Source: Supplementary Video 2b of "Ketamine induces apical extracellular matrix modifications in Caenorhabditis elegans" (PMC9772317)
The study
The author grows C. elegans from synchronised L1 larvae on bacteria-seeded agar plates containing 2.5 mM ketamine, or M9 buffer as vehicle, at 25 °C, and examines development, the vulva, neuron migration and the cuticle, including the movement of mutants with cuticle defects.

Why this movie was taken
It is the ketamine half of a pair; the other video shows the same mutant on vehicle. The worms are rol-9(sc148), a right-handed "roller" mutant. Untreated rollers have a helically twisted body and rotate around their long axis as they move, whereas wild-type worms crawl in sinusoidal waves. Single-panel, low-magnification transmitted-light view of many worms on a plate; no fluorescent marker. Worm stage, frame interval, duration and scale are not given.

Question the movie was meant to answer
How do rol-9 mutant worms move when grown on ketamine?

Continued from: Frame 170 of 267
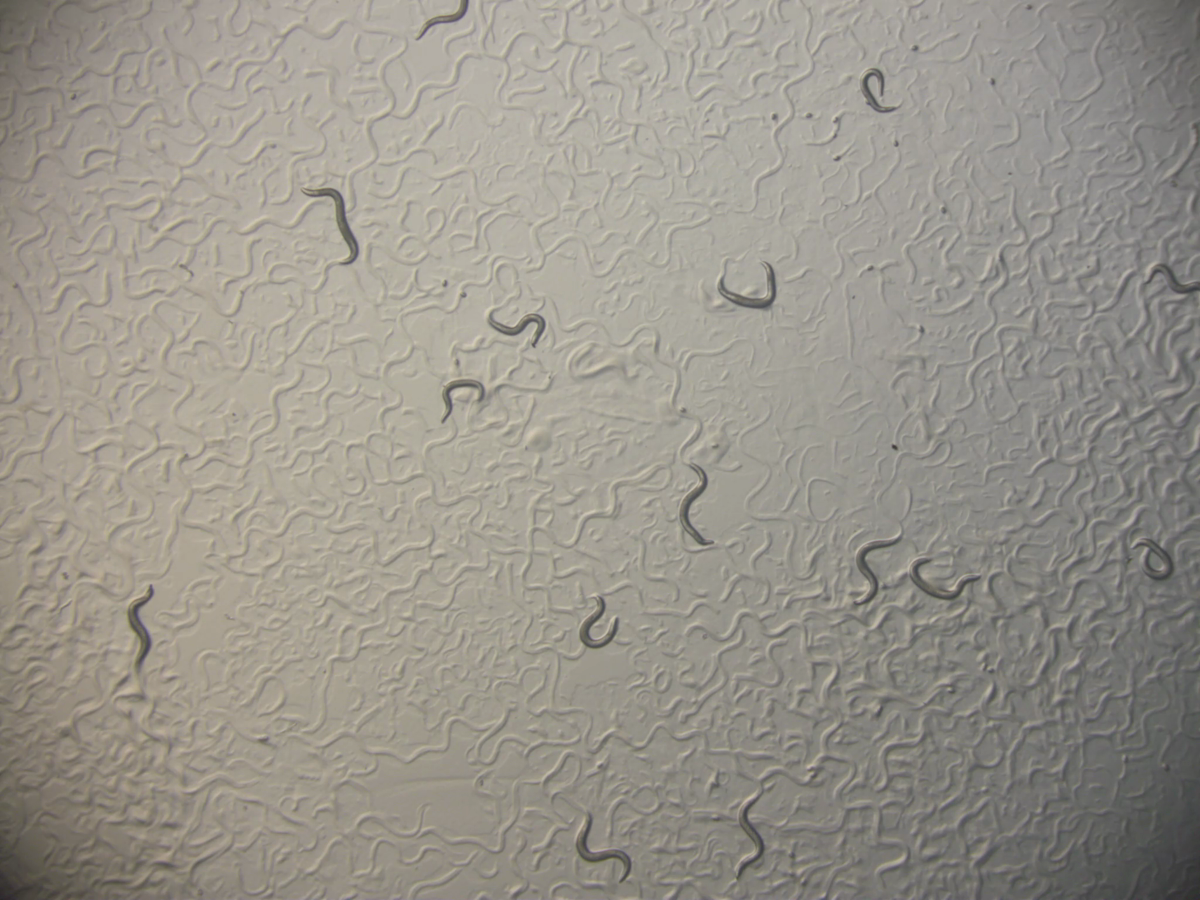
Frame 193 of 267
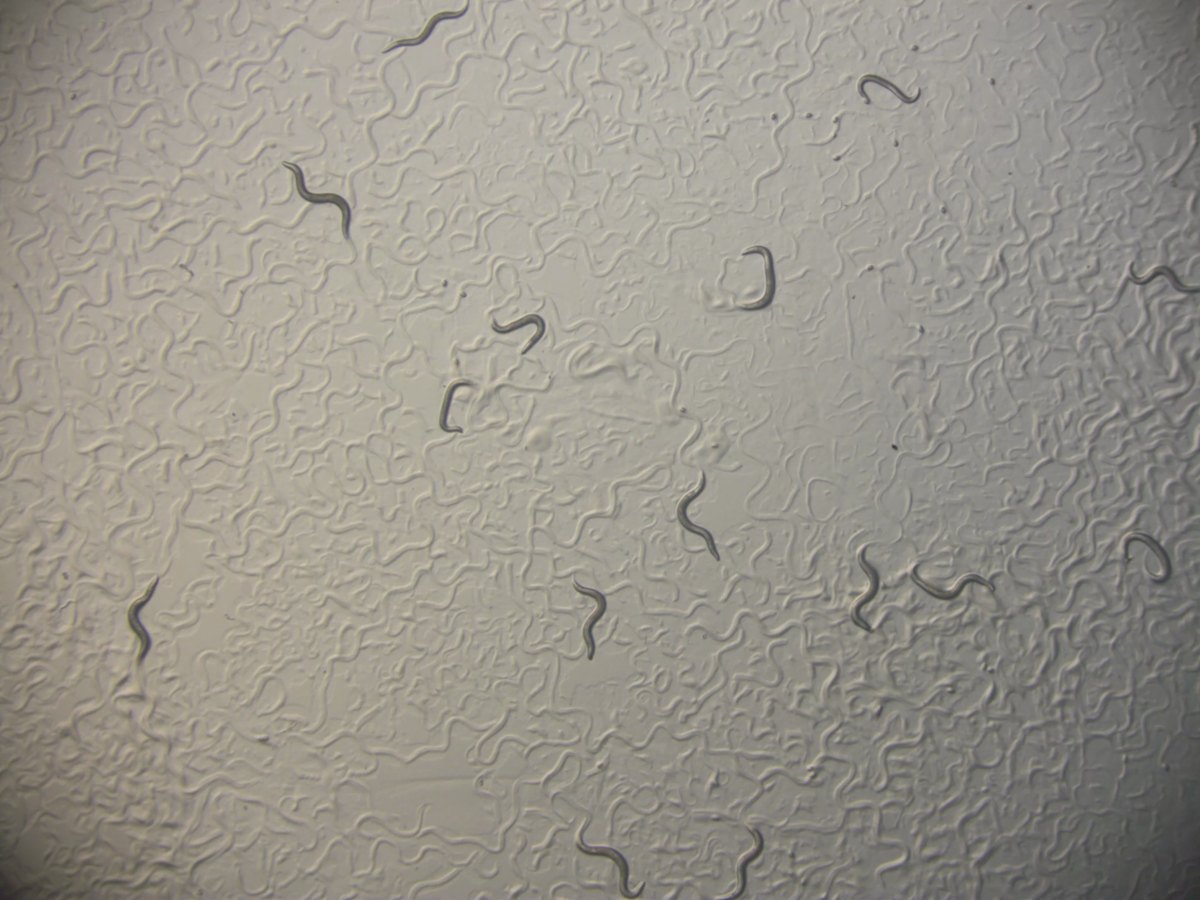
These rol-9 worms finish deep coils and return to waves, showing that bend muscles both contract strongly and relax on the drug. The looped worm near the upper edge closes its ring, then drives one end out into an open arch, making its loop another probable omega-like turn. The worm near the right edge also opens its loop, into a C, which weakens the idea of tight continuous circling there.

The worm below centre was only pausing: it straightens its deep curl and pulls upward in an S. The worm upper left and the two lowest ones keep advancing with alternating bends, while the central worm creeps.

One-sided turning also persists. The worm above centre follows its counterclockwise arc, and the lower of the central pair runs down its arch and then hooks sharply, again counterclockwise. Its twisted cuticle may favour this, or it may be turning by choice. The upper of that pair barely travels. Axial rotation remains unresolved.

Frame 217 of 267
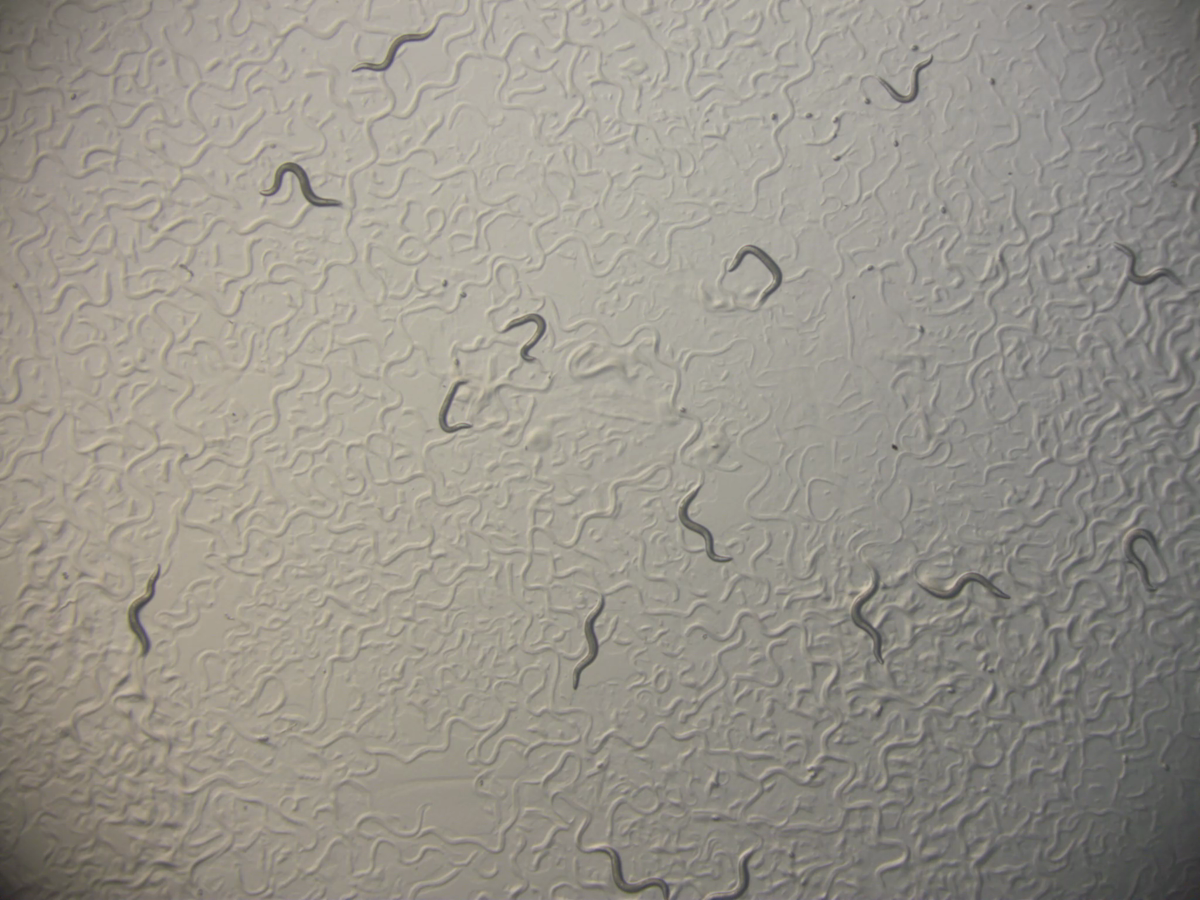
Neuromuscular coordination remains good in most of these worms, and forward bends are again followed by opposite ones. The upper-left worm arches its leading end counterclockwise, then starts turning the tip the other way as its rear feeds into the bend. The upper central worm also adds an opposite hook, though it hardly travels. The worm near the upper edge leaves its arch and swings one end upward, confirming recovery from the loop.

The worm below centre now slides toward the lower edge by a third of its length, trailing the end that had hooked. The end that led it at the start leads again, so the intervening travel toward the hooked end was probably one long bout of backing up.

The worm near the right edge does not simply escape its loop: bent wholly to one side, it slides about a third of its length counterclockwise around a tight arch. With the worm above centre, still sliding counterclockwise along its C, and the lower central one, creeping in the same sense, it shows the pattern most suggestive of twisted-body steering. The far-left worm slows to a creep. Axial rotation remains unresolved.

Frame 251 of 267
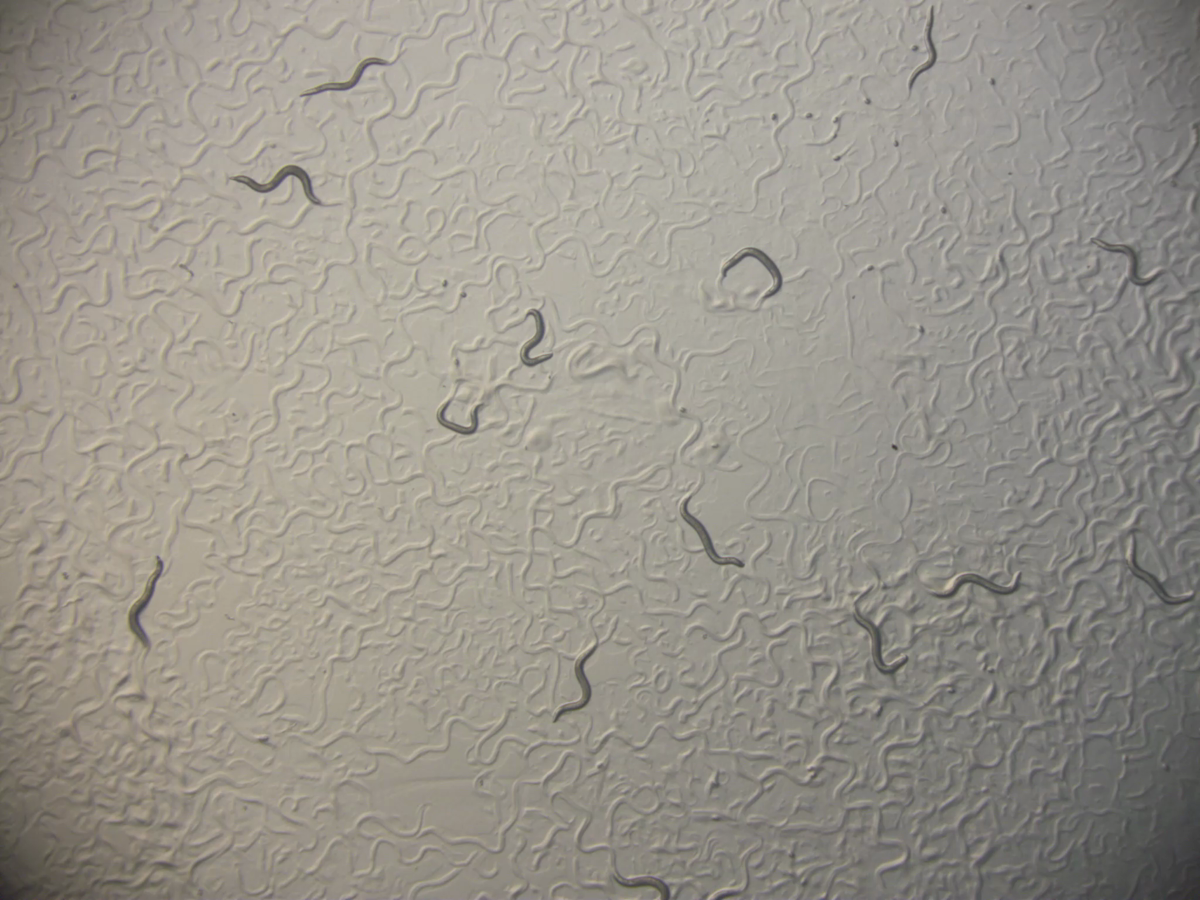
These ketamine-grown rollers again finish deep turns and resume travel, so strong contraction on one side still gives way to relaxation and opposite bending. The worm near the right edge opens its tight fold early in the interval, then slides away with only a shallow curve, which argues against sustained roller-like circling there. The worm near the upper edge also straightens out of its bend and moves off in a nearly straight S.

The upper-left worm carries its bend change through: its arch stays almost fixed on the agar while the rear feeds into it and the leading end adds a trough. The upper central worm, previously almost stationary, draws its rear over its arch into an S.

Only the lower central worm clearly tightens counterclockwise, into a U. The worm above centre seems to back along its arc, then return counterclockwise with little net travel, probably a brief reversal. Axial rotation remains unresolved.

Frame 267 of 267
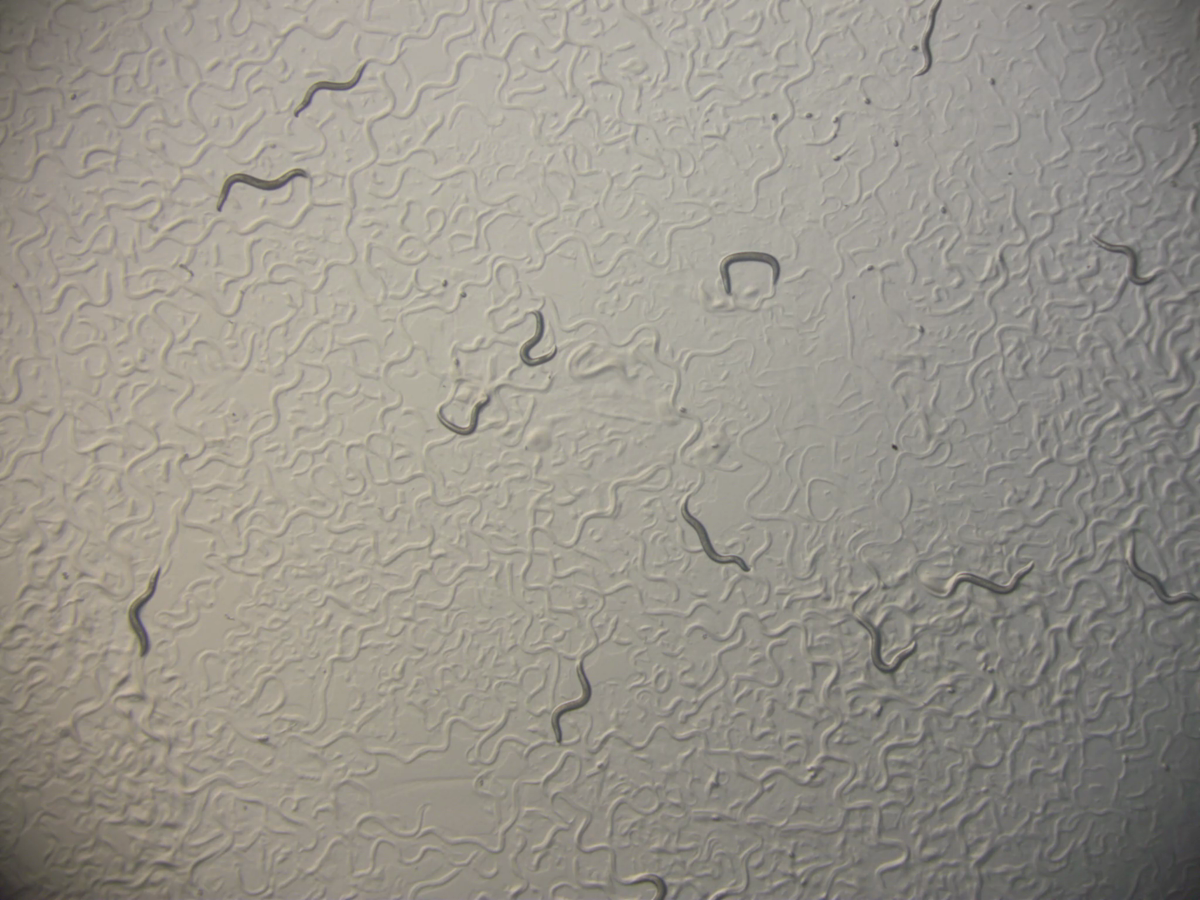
Most of these ketamine-grown rollers end the movie in coordinated undulation. In the upper-left worm, the rear half follows the front through its arch, which flattens as the leading end turns down into a new bend, so contraction is still handed from one body region to the next. Its neighbour, the worm below centre and the worm near the upper edge also advance with shallow waves, while the central worm only creeps and the far-left worm backs up slightly.

Several leading ends turn counterclockwise here, but in the undulating worms this may be just one half of an alternating wave. The worm above centre is more suggestive, again sliding counterclockwise as its arc squares into a U. The lower central worm instead creeps out of its U with its tip bending the opposite way.

Overall, flexible waves dominate and persistent arcs are a minority. In the companion movie, presumably rol-9 on vehicle, most worms instead stay C-shaped and circle counterclockwise on a lawn scored with rings. Circling is therefore weaker on this plate, as expected if ketamine partly suppresses the roller gait. Axial rotation was never resolved, and nothing here separates a cuticle cause from a neural one or from a difference in worm age.

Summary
*C. elegans* crawls when motor neurons alternately contract dorsal and ventral body-wall muscle, which is anchored through the epidermis to the collagen-rich cuticle. In rollers, a helically twisted body turns this drive into rotation and often circling.

At frame 1 these worms hold mixed postures: S-waves, C- or V-shapes, a ring and a spiral. By frame 64 the ring and spiral have opened, several worms advance as each segment follows the front, and one folds into a loop, probably an omega-like turn, which opens by frame 96. Between frames 96 and 170, several arc-shaped worms add opposite bends, so turning side is not fixed, and some worms reverse, notably the one below centre. Between frames 193 and 251, deep folds near the upper and right edges open and those worms move off, the latter after sliding counterclockwise around a tight arch. By frame 267 shallow waves predominate. The worm above centre is the main exception, staying one-sided and shifting mostly counterclockwise. Strong contraction, relaxation and bend propagation all remain functional.

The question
If the file assignment is right, most rol-9 worms grown on ketamine travel with flexible, alternating bends, while a minority keep persistent arcs. The companion movie, presumably rol-9 on vehicle, looks clearly different: its lawn is scored with closed rings and most worms circle counterclockwise. Averaged over worms, bodies are bent almost wholly to one side about 62% of the time there (9 worms) against 22% here (15 worms), and the worms turn about 91° counterclockwise per body length travelled against 28°. Circling is thus weaker here but not abolished. The two other movies, presumably rol-6 on vehicle and ketamine, show the same contrast of rings and wavy tracks. Limits remain: one plate per condition, no labels in the frames, and no view of axial rotation, so worms that look planar could still roll slowly. The movie also cannot say whether cuticle or neuromuscular control changed.

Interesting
1. The worm above centre moves around one small circuit: it lies on the left of it at frames 1–146, on the right at 193 and across the top at 267. It circles in the same sense as most vehicle worms, so it may retain roller steering while its neighbours do not, implying variable suppression. I am confident of the circuit, less of the cause. High-magnification tracking, then imaging of that animal's cuticle ridges (alae), would test this.

2. The worms here are about 30% shorter on screen than those in the companion movie, and also thinner. If magnification was the same, they are younger or growth-delayed. Many roller mutants roll only from late larval stages or as adults (PMC11304992), so stage could contribute to the weaker circling. Stage-matched worms filmed with a scale bar would test this.

3. Several worms reverse or make deep loops and release them (frames 19–96, 96–122, 146–251). NMDA-type receptor subunits are expressed in the command interneurons for reversal (PMC6944407), yet nmr-1 mutants bend at a normal rate while crawling (PMC4121140), so a ketamine effect on turning is speculative. Reversal and turn rates could be compared on vehicle and ketamine, in wild type, rol-9 and nmr-1 mutants.

